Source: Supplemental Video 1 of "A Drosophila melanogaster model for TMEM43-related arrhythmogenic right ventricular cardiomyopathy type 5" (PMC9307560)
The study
The authors examine CG8111, the fly counterpart of human TMEM43, in which the variant p.S358L is linked to an inherited cardiomyopathy. They make knock-out flies and flies that overexpress wild-type CG8111 or the matching variant, p.S333L, using the UAS/GAL4 system.

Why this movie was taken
It belongs to the heart tests, in which handC-GAL4 drives expression in the heart and adult hearts are recorded for semi-automated optical heartbeat analysis (SOHA). The text cites it for five-week-old males expressing CG8111 p.S333L. Greyscale, apparently transmitted light, with no fluorescent marker. The first and last frames show different views, so the file probably joins two or more recordings; their number, order and genotypes are not labelled, and a wild-type or control clip may be included. The clideo.com mark is from editing software. No clock, scale bar or frame rate is given; about 293 of the 1494 frames are distinct, so many are repeats.

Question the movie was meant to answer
How does the heart wall move over time in these flies, and does the movement differ between recordings?

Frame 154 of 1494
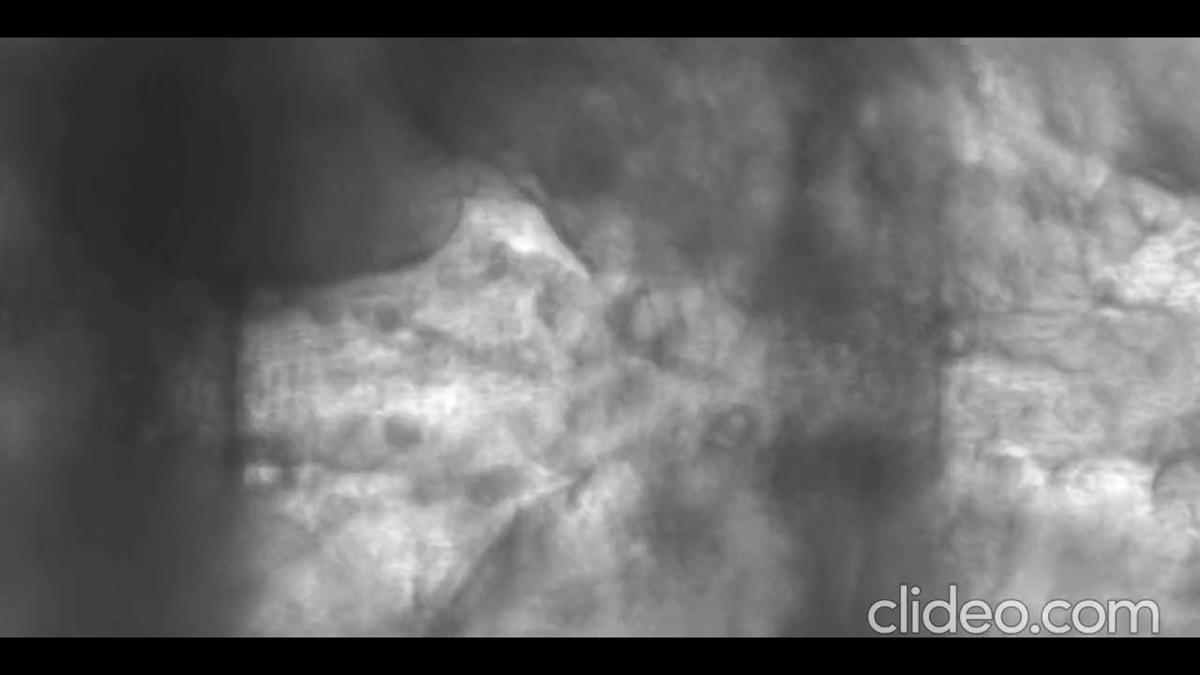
The adult fly heart is a muscular tube along the dorsal midline of the abdomen, built from paired cardiomyocytes around a lumen. In work on other fly hearts, its beat is myogenic: calcium entry triggers the circular myofibrils to shorten, narrowing the tube and driving hemolymph, which enters through valved ostia. Alary muscles suspend the tube, longitudinal muscle lines its ventral side, and pericardial nephrocytes filter hemolymph alongside.

Here the heart probably runs lengthwise between the uneven tissue borders. SOHA uses an opened, semi-intact abdomen [PMC8623483], so the broad dark bands are probably pigmented tergite cuticle lying behind the tube. Fine, regular striations beside one band suggest ordered contractile fibres, of the heart wall or its ventral longitudinal muscle. The tented tissue flanking the tube may be an alary attachment, and the rounded bodies beside it pericardial or fat cells.

An opening title, handC > CG8111WT, five-week-old male, directly precedes this heart, so it most likely overexpresses the wild-type protein. It is the comparison for CG8111 p.S333L, controlling for excess protein and age. Later work places the fly protein in ER/SR membrane [PMC12618784], so its effects on beating may be indirect. The tissue looks structurally intact, but one view cannot separate systole, diastole or arrest; wall movement must show that.

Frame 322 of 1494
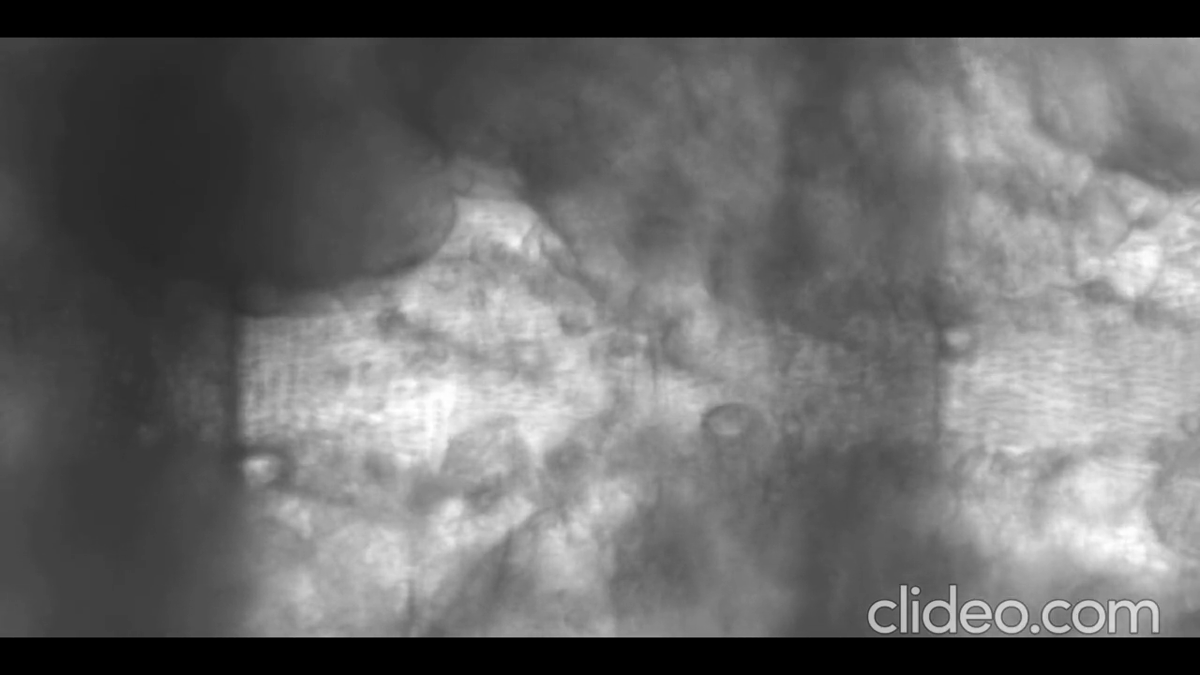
The heart overexpressing wild-type CG8111 beats repeatedly: it contracts six times in this interval (most displaced near frames 157, 190, 226, 253, 277 and 301) and relaxes to nearly the same shape each time. In each beat, margins beside the tube move toward the midline, the tented attachment is drawn out, the dark lobe shifts and the fine striations vanish. This fits cardiomyocytes narrowing the tube and pulling on tissue attached to it. The brief displaced shape is therefore probably systole. The shape held for most of each cycle is probably diastole, when fibres at one end of the tube look mostly lengthwise and those at the other end show cross striations; the lengthwise ones may be ventral longitudinal muscle.

Spacing between beats is about 24 to 36 frames, so the rhythm is fairly even but not clock-like. In some beats the stretch with lengthwise fibres has already moved while the cross-striated stretch still looks relaxed, as if excitation spreads along the tube. The repeated return argues against refocusing or drift as the cause.

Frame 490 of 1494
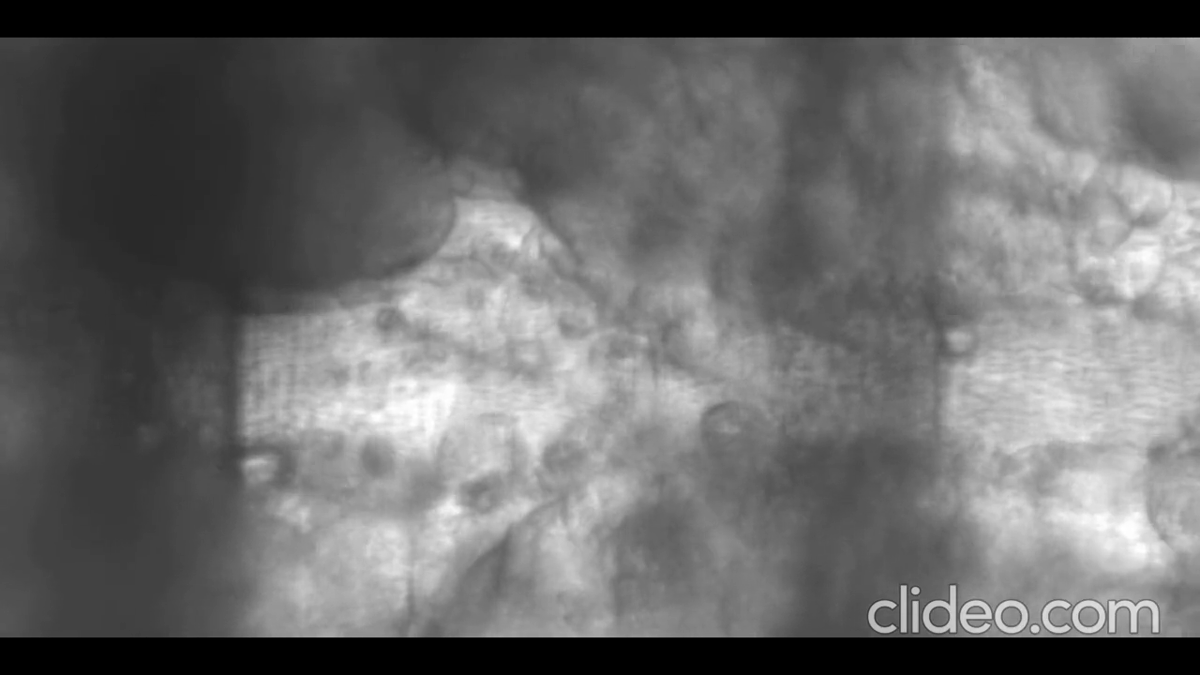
The heart keeps its rhythm, contracting seven times in this interval (near frames 334, 358, 385, 406, 436, 457 and 481), as expected if a pacemaker within the myogenic tube fires steadily. Each time the wall and its attached tissue shift together: the tented attachment is drawn out, the dark lobe moves and the fine striations blur as fibres change shape or depth. They then return to nearly the same resting shape, which again favours contraction over refocusing.

The longer-held shape is therefore probably diastole, and the brief one systole, although I cannot trace lumen width across the whole tube. Known fly systole needs calcium release and actomyosin shortening, with calcium reuptake allowing relaxation. Rounded cells beside the tube, perhaps pericardial cells or hemocytes, move with each beat and settle close to where they were.

Beats follow one another by about 21 to 33 frames, with none missing. Playback rate is unknown, so this gives relative regularity but not beats per second.

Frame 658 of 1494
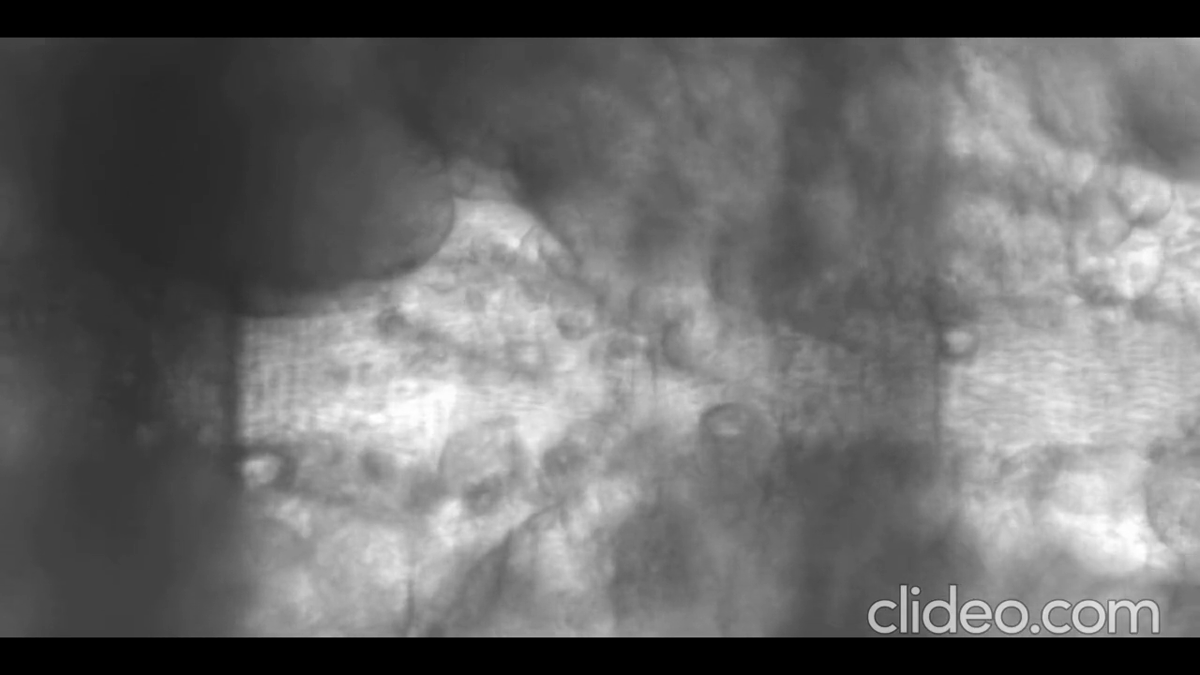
The heart goes on beating steadily, with six contractions in this interval (near frames 511, 547, 577, 598, 619 and 640), spaced about 21 to 36 frames apart. From rest, the tissue reaches or nearly reaches its most displaced shape within about three frames: the dark lobe withdraws, the tissue on the opposite flank moves toward the midline, and the striations give way to sharp lengthwise margins. Rounded cells that appear to ride on opposite sides come closer together, which supports local narrowing in systole, though changes in depth make their identities less certain.

The return is graded. Most of it takes about six frames, and a small remainder fades over roughly nine more before the tissue is still. In fly hearts generally, cardiomyocytes relax as SERCA clears calcium and elastic matrix and alary attachments recoil. The cells settle almost where they began, so they are probably tethered. The order fits fast shortening and slower final relaxation, repeated from beat to beat, although without a clock neither phase can be given in seconds.

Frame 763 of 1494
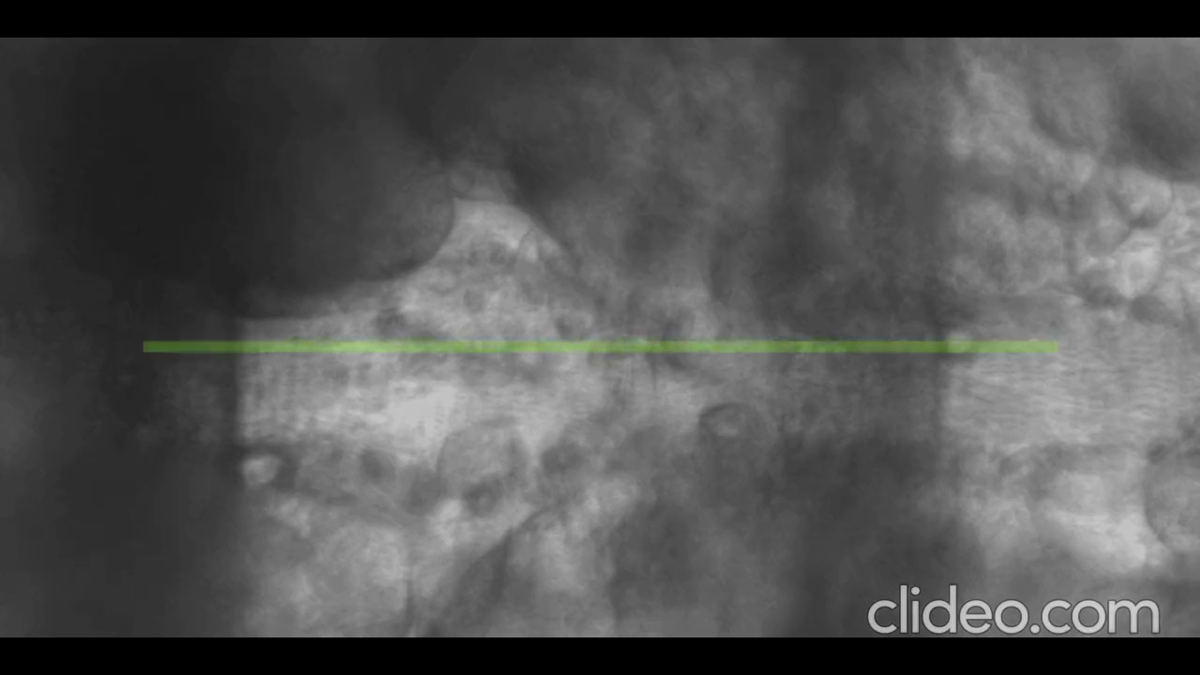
The heart beats four more times (near frames 667, 688, 712 and 733), about 21 to 27 frames apart, and each time relaxes back to the same resting shape, so the muscle and its suspension still reset reliably. At full displacement, lengthwise margins replace the striations on both sides of the dark cuticle band, so cardiomyocytes in both stretches are probably active in every beat.

They are not exactly simultaneous. When a beat is caught at its start, the stretch with lengthwise fibres is already displaced while the cross-striated stretch still looks relaxed, and the first stretch also regains its texture earlier. Across this fly's beats the lead is about one frame. Excitation spreading along the tube through coupled cells would produce this order, although passive pulling between segments could contribute. I cannot tell which end is anterior, so the direction of the wave is open.

No contraction is visible after 733. The final dimming with a drawn line is probably an editing transition, not a change in the heart. Over the whole clip beats recur every 21 to 36 frames without a missed one, a fairly regular rhythm for this five-week-old fly overexpressing wild-type CG8111.

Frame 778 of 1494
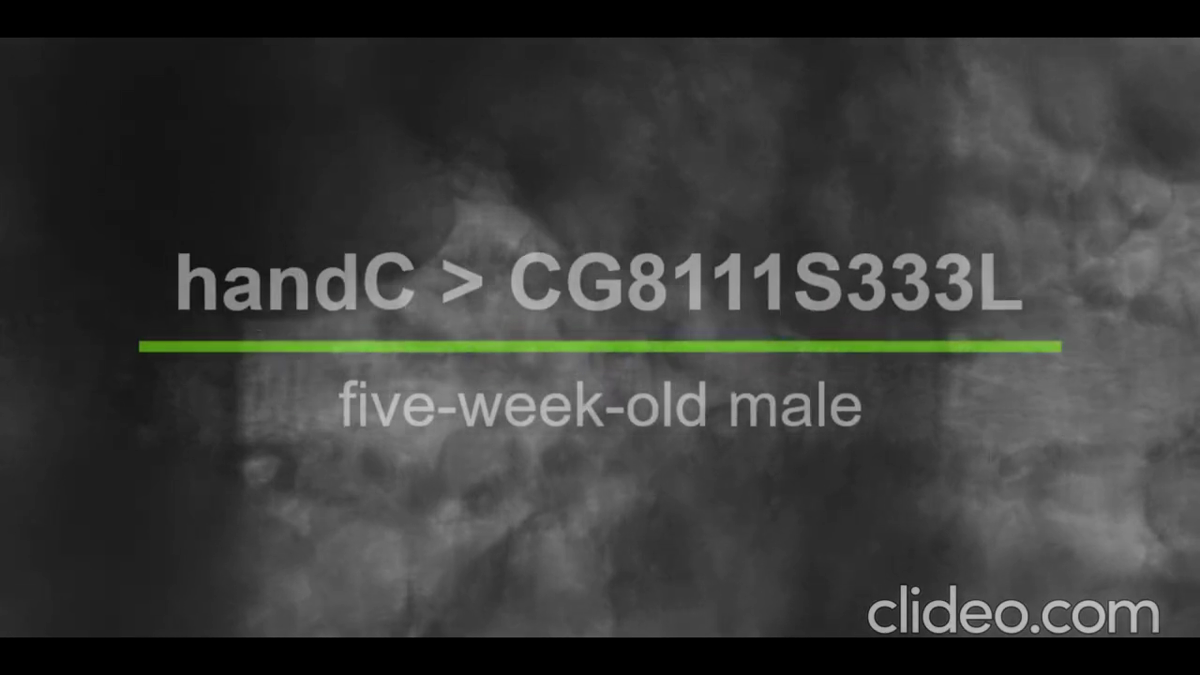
The heart stays in its resting shape, probably diastole, with striations, rounded cells and tented attachment all in place while the picture dims evenly; no beat is visible in this stretch.

What is new is a second genotype title: handC > CG8111S333L, five-week-old male. The fly now fading was itself introduced by a title, handC > CG8111WT, so this one most likely introduces the next recording. The regular beats described so far should therefore be read as those of an age-matched fly overexpressing the wild-type protein, not as mutant behaviour.

In other work, the handC driver is active in cardiomyocytes and pericardial nephrocytes, so the variant could act within contractile cells or through the nephrocytes beside them. Five weeks is also old for a fly, and ageing alone makes wild-type hearts less regular. Any p.S333L effect on rhythm therefore has to be judged against an age-matched comparison such as the heart just seen.

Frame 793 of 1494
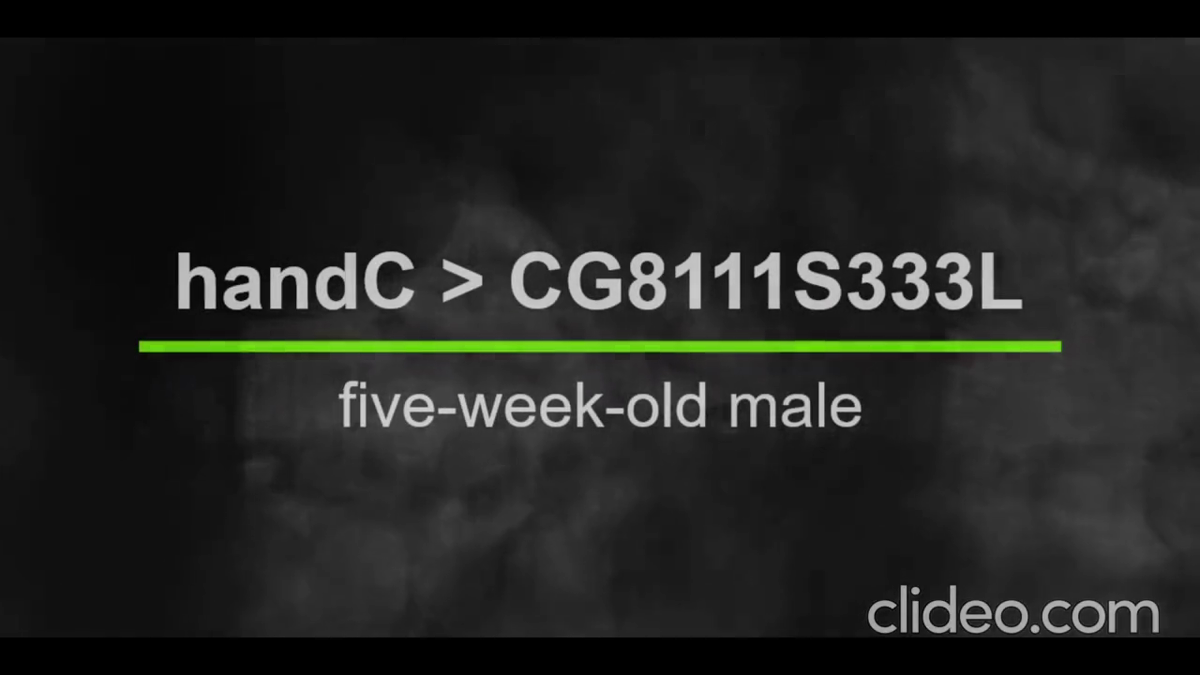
The heart shows no visible contraction here: the striations, the rounded cell beside the tube and the tented attachment keep their resting positions until the fade almost hides them, so the cardiomyocytes are probably still in diastole. About 60 frames have now passed since the last visible beat, longer than any gap in this fly's rhythm, just as the transition plays. The fade is therefore probably running over a held picture, and this stillness should not be counted as a pause in the heartbeat.

The genotype title strengthens as this fly, named earlier as a wild-type CG8111 overexpressor, disappears, so it most likely introduces the next heart. In that fly, GAL4 would drive p.S333L on top of the fly's own CG8111, assuming that gene is intact. An altered beat there would suggest a dominant action of the variant, and because the fly just seen carries excess wild-type protein, excess alone would be a weaker explanation, as far as one animal of each can show.

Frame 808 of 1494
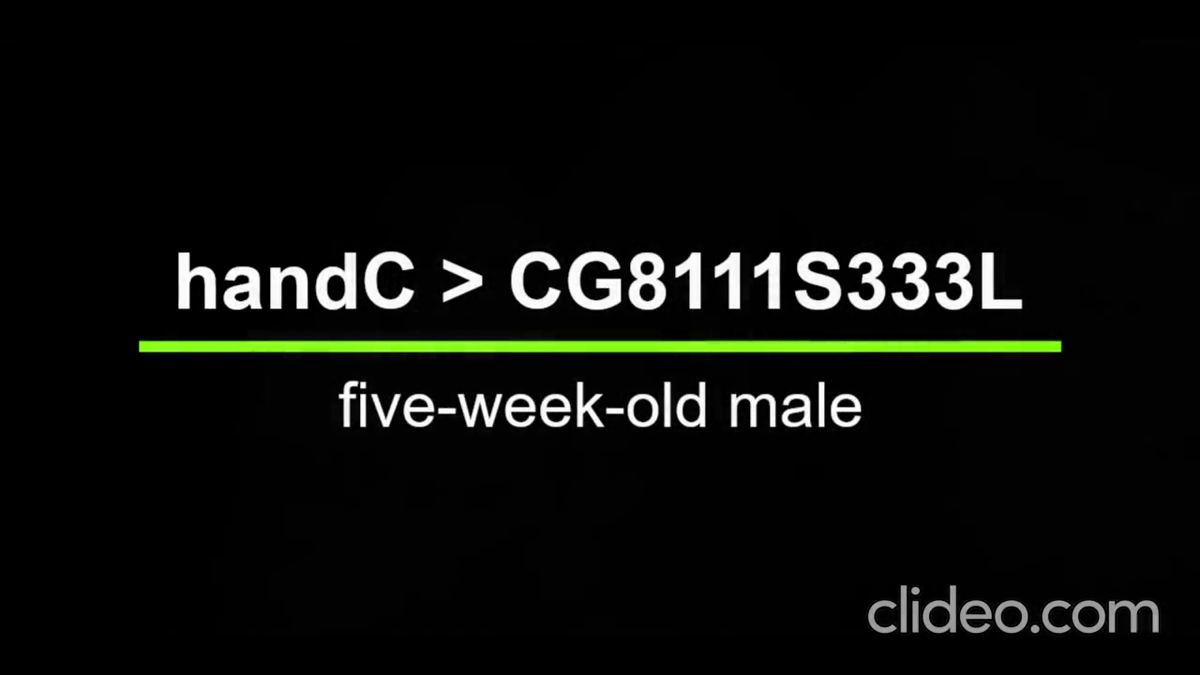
The first fly's heart can no longer be followed: its faint tissue outlines hold their resting positions until they fade out completely, with no contraction visible beforehand. The heart was probably still in diastole when the view ended, but this tells us nothing about its rhythm.

The handC > CG8111S333L title now stands alone after that heart has gone, as the CG8111WT title stood alone before it, which further supports its naming the next fly. What the wild-type-overexpressing heart offers for comparison is a wall and attachments that moved together every 21 to 36 frames and returned to nearly the same resting shape. If p.S333L disturbs cardiomyocyte excitation or relaxation, the next heart could differ in beat spacing, extent of narrowing or recovery, though a difference between two single flies could also be individual variation.

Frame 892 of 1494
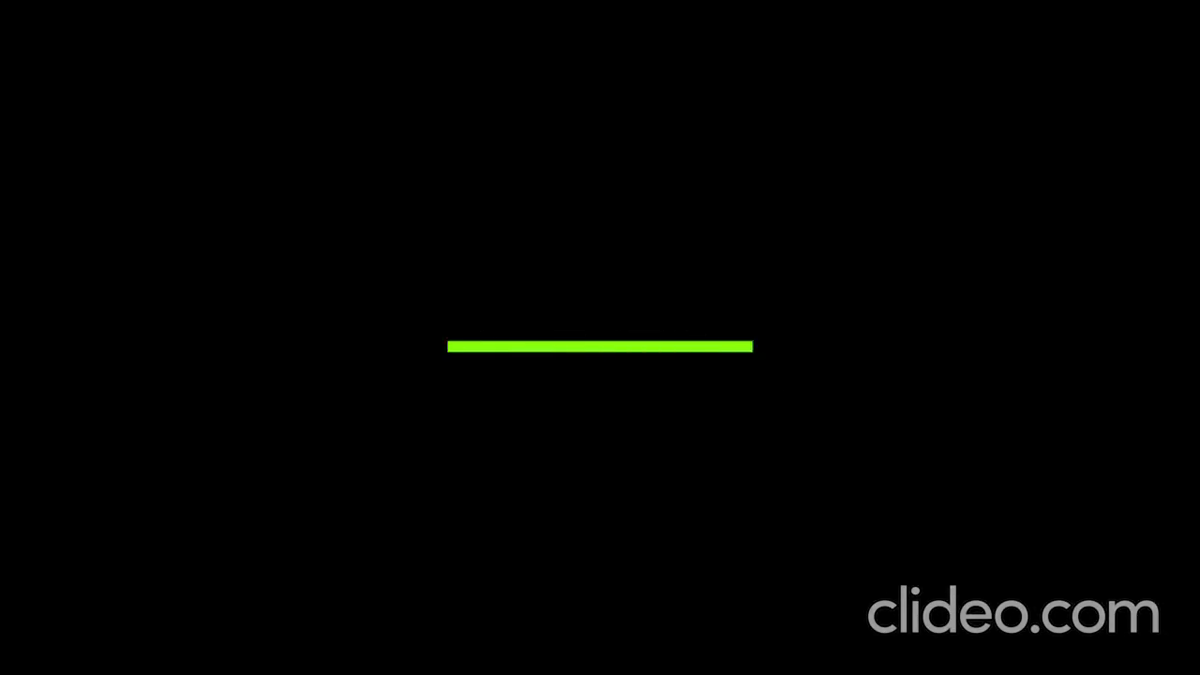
No heart is in view during this interval: the handC > CG8111S333L title holds alone and then closes, so the gap says nothing about beating, pausing or arrest in either fly. The CG8111WT title closed in the same way just before the first heart appeared, so this one very probably names the next heart.

The first useful sign will be whether that heart's wall leaves and regains one resting shape, and at intervals as even as those of the earlier heart. Incomplete return could point to slow calcium clearance or stiff tissue, uneven intervals to unstable excitation, and small excursions to weak shortening. These are guesses about mechanism, since wall movement alone cannot separate them, and a different body segment or focal depth could also change how large a beat looks.

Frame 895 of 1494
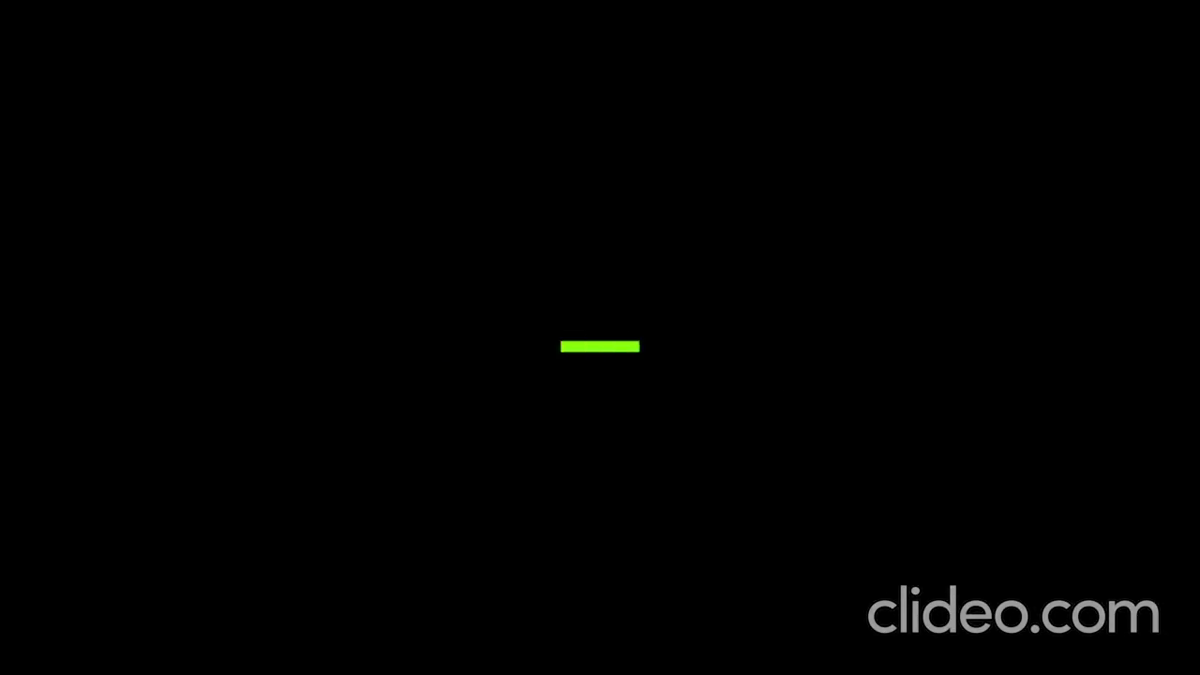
No heart is visible in this interval, and nothing about either fly's physiology changes; only the last piece of the title animation closes, with no tissue behind it even when the picture is brightened. The gap is an edit between recordings, so it cannot be read as a pause or arrest, and it gives no interval for judging rhythm.

The assignment of handC > CG8111S333L to the next heart is very probable, since the first fly's title closed in the same way before its heart appeared. When that heart appears, its resting shape has to be established first, because without knowing where the relaxed wall sits, a contraction cannot be told from a relaxation, nor a sustained contraction from a long diastole.

